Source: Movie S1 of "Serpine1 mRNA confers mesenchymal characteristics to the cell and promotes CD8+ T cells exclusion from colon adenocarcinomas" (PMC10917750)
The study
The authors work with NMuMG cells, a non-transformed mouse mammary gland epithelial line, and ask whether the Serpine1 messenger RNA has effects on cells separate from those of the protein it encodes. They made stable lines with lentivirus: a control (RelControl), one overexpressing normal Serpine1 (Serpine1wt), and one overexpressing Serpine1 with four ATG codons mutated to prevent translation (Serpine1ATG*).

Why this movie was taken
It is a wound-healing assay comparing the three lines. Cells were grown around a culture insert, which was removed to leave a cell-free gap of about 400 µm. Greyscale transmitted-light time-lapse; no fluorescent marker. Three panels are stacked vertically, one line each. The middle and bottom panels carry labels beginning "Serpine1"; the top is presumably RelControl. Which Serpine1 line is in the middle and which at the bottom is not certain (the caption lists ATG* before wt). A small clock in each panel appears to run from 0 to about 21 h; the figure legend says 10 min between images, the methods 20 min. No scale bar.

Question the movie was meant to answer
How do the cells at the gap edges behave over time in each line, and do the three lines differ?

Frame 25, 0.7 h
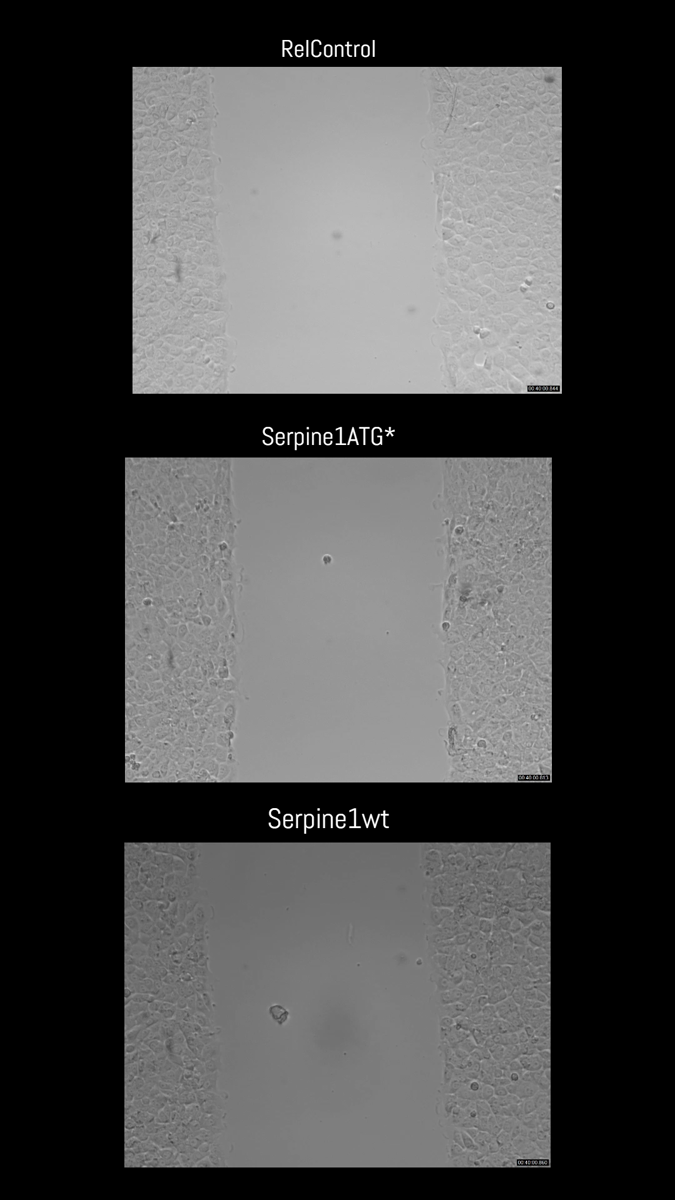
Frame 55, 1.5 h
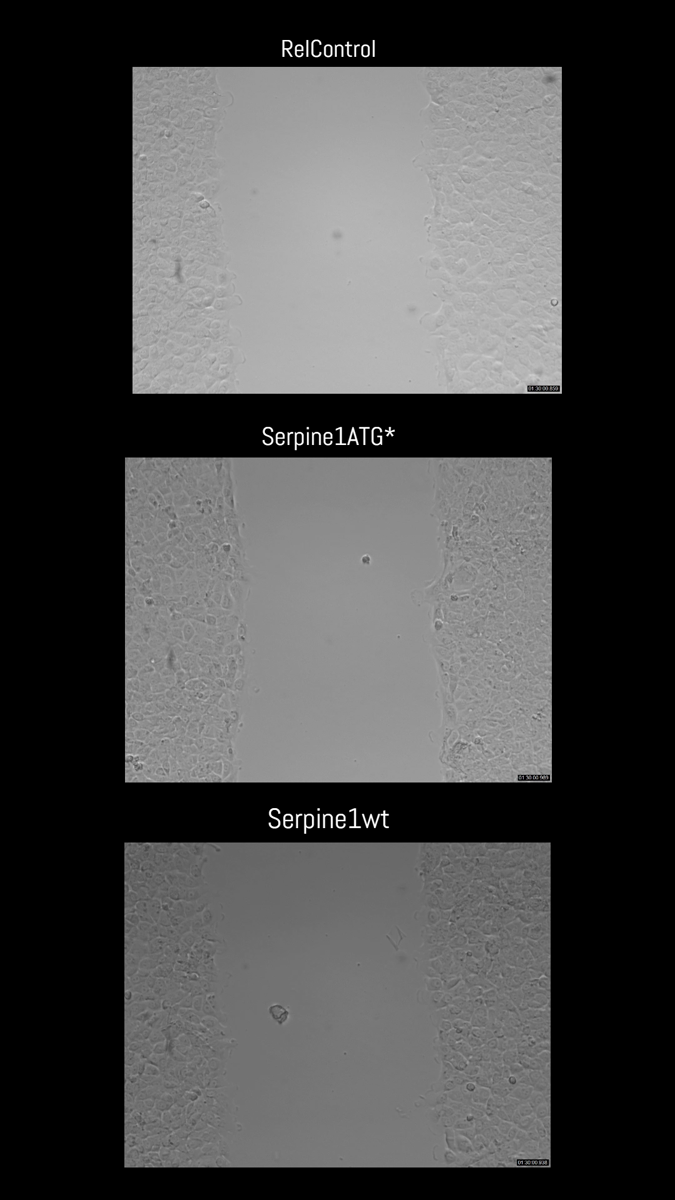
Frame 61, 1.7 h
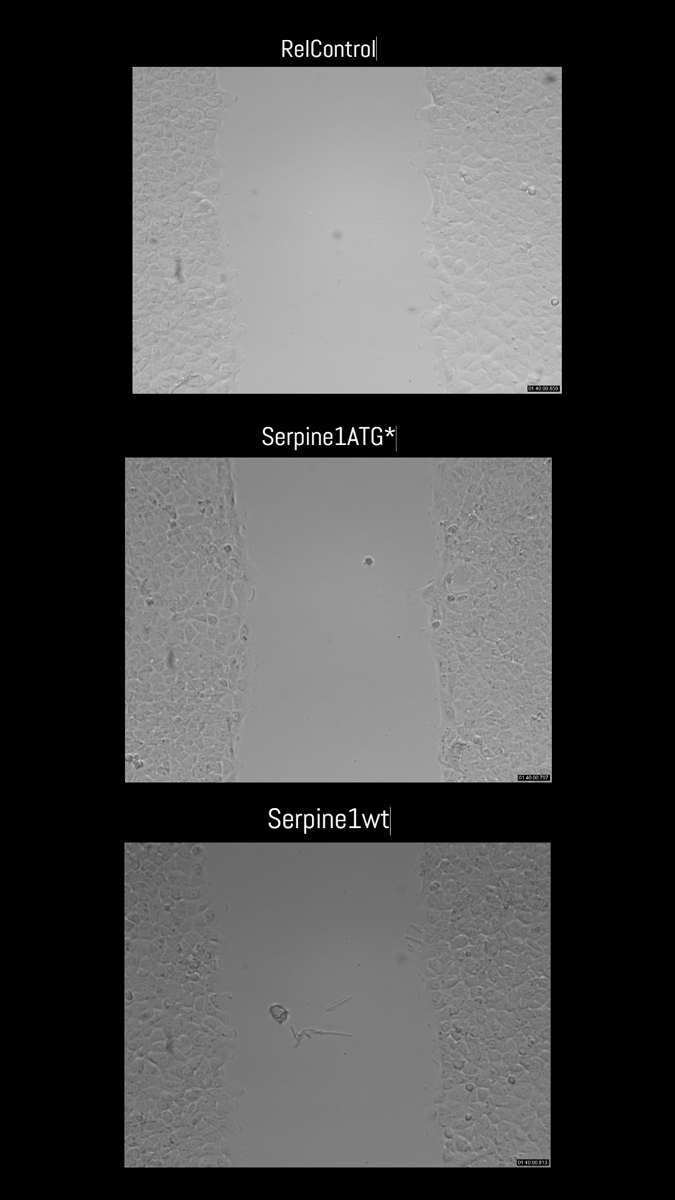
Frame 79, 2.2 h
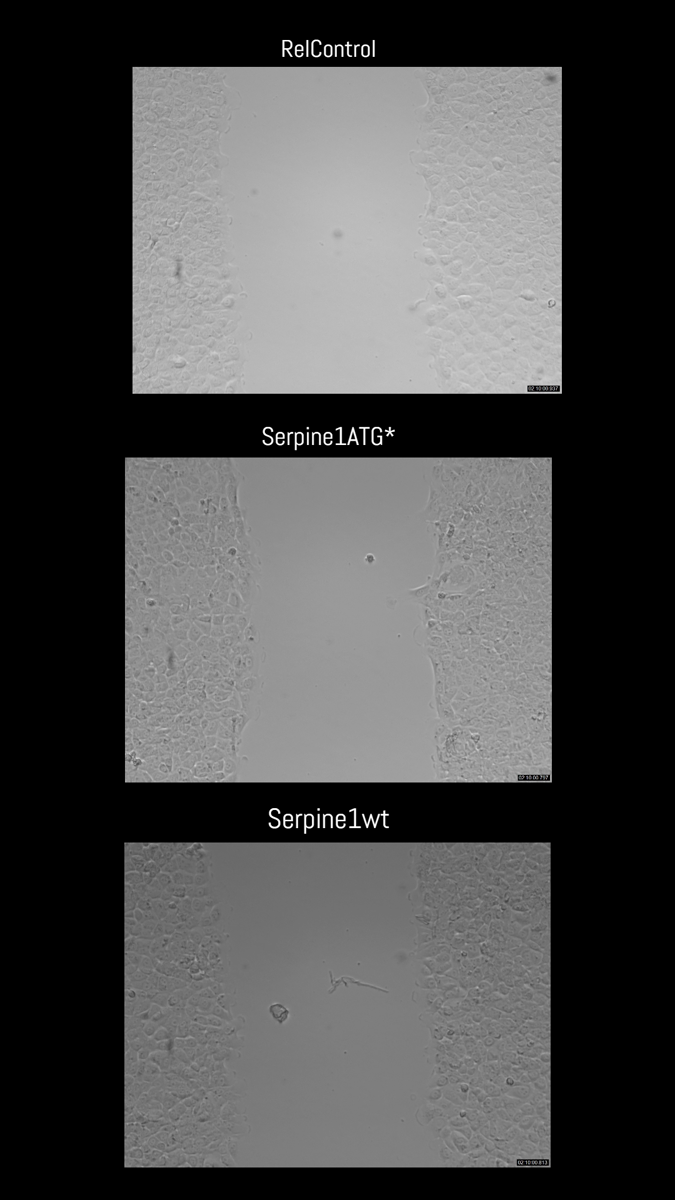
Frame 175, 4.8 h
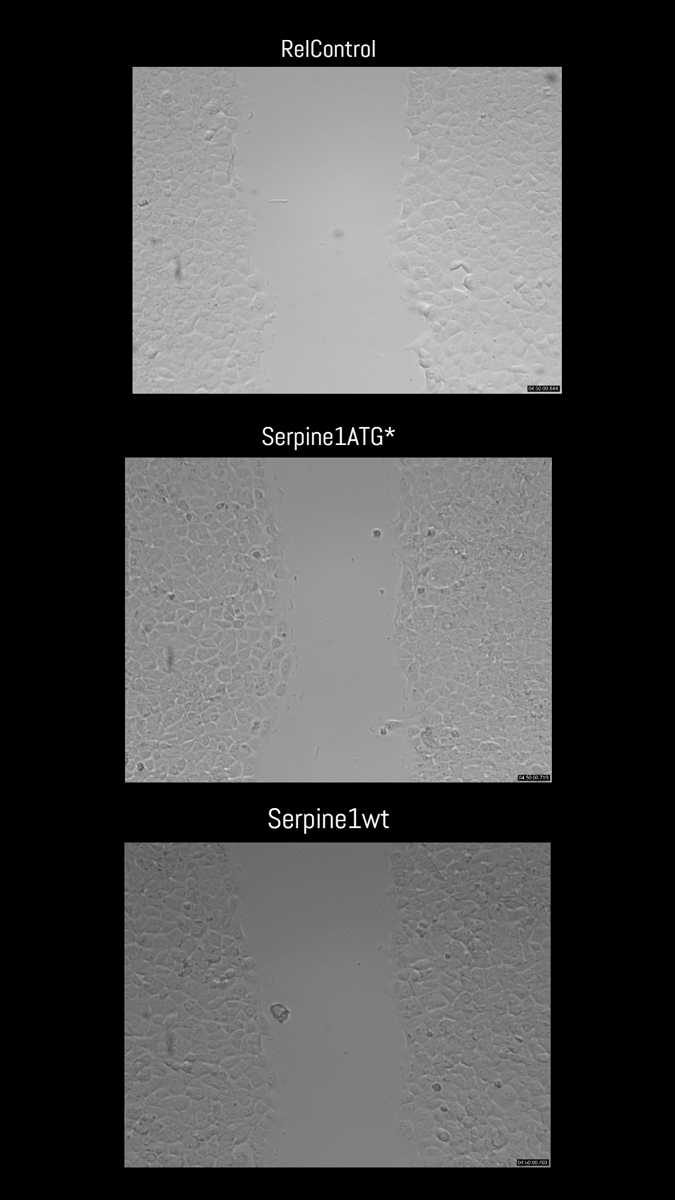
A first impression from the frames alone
Protrusion begins alike in the three lines, and closure speeds separate only later. Seen: edge lamellipodia are present in every line by about 0.3 h, and gap loss is similar (about 12 to 15%) until 2.2 h. By 4.8 h the order is Serpine1ATG*, Serpine1wt, RelControl, and it holds to closure (soon after 9 h, about 11.2 h and about 12.8 to 13.6 h). Inference: the RNA-linked difference may lie downstream of lamellipodium formation, in adhesion maturation, traction, junctional force transmission or release of followers from crowding. A delayed onset also leaves room for a wound-induced transcriptional step. The untranslated line being at least as fast as wt argues against secreted PAI-1 as the only cause. One field per line is a serious limit.

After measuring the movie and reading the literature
Wound lines separate earlier than their outlines show
In one filmed field per line, the wound outlines close at the same rate for the first hour, but cells just behind all four Serpine1-line edges outpace control cells by 1 to 1.5 hours, so the later parting of the outlines does not by itself show a delayed effect of the RNA.

The limit comes first: the movie has one field, two fronts, per line. Whether the early timing repeats between wells cannot be tested on the deposited movies, and neither other movie repeats this comparison.

The first reader saw the three NMuMG lines begin closing alike and separate later, and inferred a step after protrusion, perhaps delayed. The outline half is largely right. Clocks confirm 10 min images. Each gap loses about 6 % in the first hour; by 4.8 h control has lost 33 %, Serpine1wt 42 % and Serpine1ATG* 47 %. Serpine1wt leaves control first, near 2.2 h, with ATG* at about 3-4 h, and the moment shifts with the edge threshold.

The outline is a poor clock for migration, because edge spreading adds to it. I therefore tracked texture just behind each front, where cell bodies dominate; an imposed shift was recovered equally in the three panels. At 0.5-1 h, 3 of 4 Serpine1 fronts beat both RelControl fronts, and from 1 to 6 h all 4 of 4 do so in every window, and beat the S2 control fronts too. Bodies thus part by 1-1.5 h, before the ATG* outline does. Within Movie S1 the half-rise time does not differ detectably from control, while the plateau is 1.66 times higher in ATG* and 1.46 times in wt. The simplest reading is a common start-up followed by faster migration. Known epithelial sheets also spread for 1-3 h before they migrate (PMC3167843). That the early excess of edge over bodies is spreading here is inferred.

Several results go against this. The S2 control moves its bodies as fast at 0.5-1 h as the Serpine1 lines and rises 0.6-0.7 h earlier than they do, so start-up varies between control wells. Cells further back part only at about 1.5 h. ATG* keeps gaining until 4-6 h. An outline fit suggests a slower start in ATG*. A delay of about half an hour or more is therefore not excluded, and the reader's mechanism is neither shown nor refuted; I call it undecided. Traction, junctions, transcription and starting density are untested, and density alone can set sheet speed (PMC5990758).

The paper already reports the final order, plots closure at 5 and 9 h from three values per line, and shows no extra SERPINE1 protein in ATG*. Movie S3 ends in the same order. Figure S7 holds no migration data. What is left is modest: early kinetics from one field per line, and a warning that equal early outlines need not mean equal migration. Body tracking over 0-3 h in the replicate wells, with cell counts, would settle it.

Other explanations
1. Truly delayed effect (wound-induced step, adhesion maturation, junction force transmission, release of followers), about 20 %. For: outlines alike for 1 h; bodies not clearly apart before 1 h; cells 66 px back part only at about 1.5 h; ATG* keeps gaining to 4-6 h; later rise than the S2 control. Against: bodies already apart by 1-1.5 h, and half-rise matches RelControl; the RNA is overexpressed constitutively (Fig. 3B). Action downstream of edge protrusion, without a delay, is compatible with the best explanation. Traction, junctions and transcription are untested.
2. Well differences in density, insert position or delay before imaging, about 25 %. For: one well each; control wells differ in start; density sets sheet speed (PMC5990758). Against: the two control plateaus agree; a time offset alone does not change a plateau; Fig. 3E has three values per line in the same mean order. Cell counts were not possible; texture scale (1.75-2.06 px) is a weak proxy.
3. Segmentation or tracking artefact, about 5 %: threshold moves the separation time, but tracking calibration is equal and later order is stable.
4. Proliferation: unlikely this early; growth slopes similar (Fig. S3).

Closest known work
Nearest: PMC3167843 (opened): healing starts with spreading of edge cells (1-3 h), then migration, and early area is discounted when rates are compared. Same logic; enzymatic denudation, no Serpine1. What is left as new is only the 0-5 h front and body kinetics of these three lines, in one field each.
PMC10917750 (source, opened): same final order, no early kinetics.
PMC3435317 and PMC4109844 (opened): acceleration spreading back through cell layers with HGF/SF; different stimulus.
PMC5990758 (opened): density and lamellipodia set sheet velocity.
PMC3151495 (opened): review of PAI-1 protein in wound-edge migration; cites Providence and Higgins 2004 on two phases of wound repair (original not opened).
PMC6081425 (opened): Serpine1 transcript degrades miR-30b/c in fibroblasts; no migration result seen in passages read.

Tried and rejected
My first draft put the body difference in the first hour and called the ramp shared by all controls. A check came out against both: the S2 control is as fast at 0.5-1 h as the Serpine1 lines and rises earlier than all S1 lines. Both claims are withdrawn.
Ramp fit to the outline: tau 0.22 [0.01, 0.51] h control, 0.45 [0.19, 0.73] wt, 0.94 [0.50, 1.69] ATG*, which favours a slower start in ATG*; it mixes spreading and migration, and body half-rise times do not show it, but it counts for the delay rival. Raw area with debris overstated wt loss and was replaced. Apparent widening of the S2 knockout gap in the first hour not interpreted. S3 onset timing abandoned.

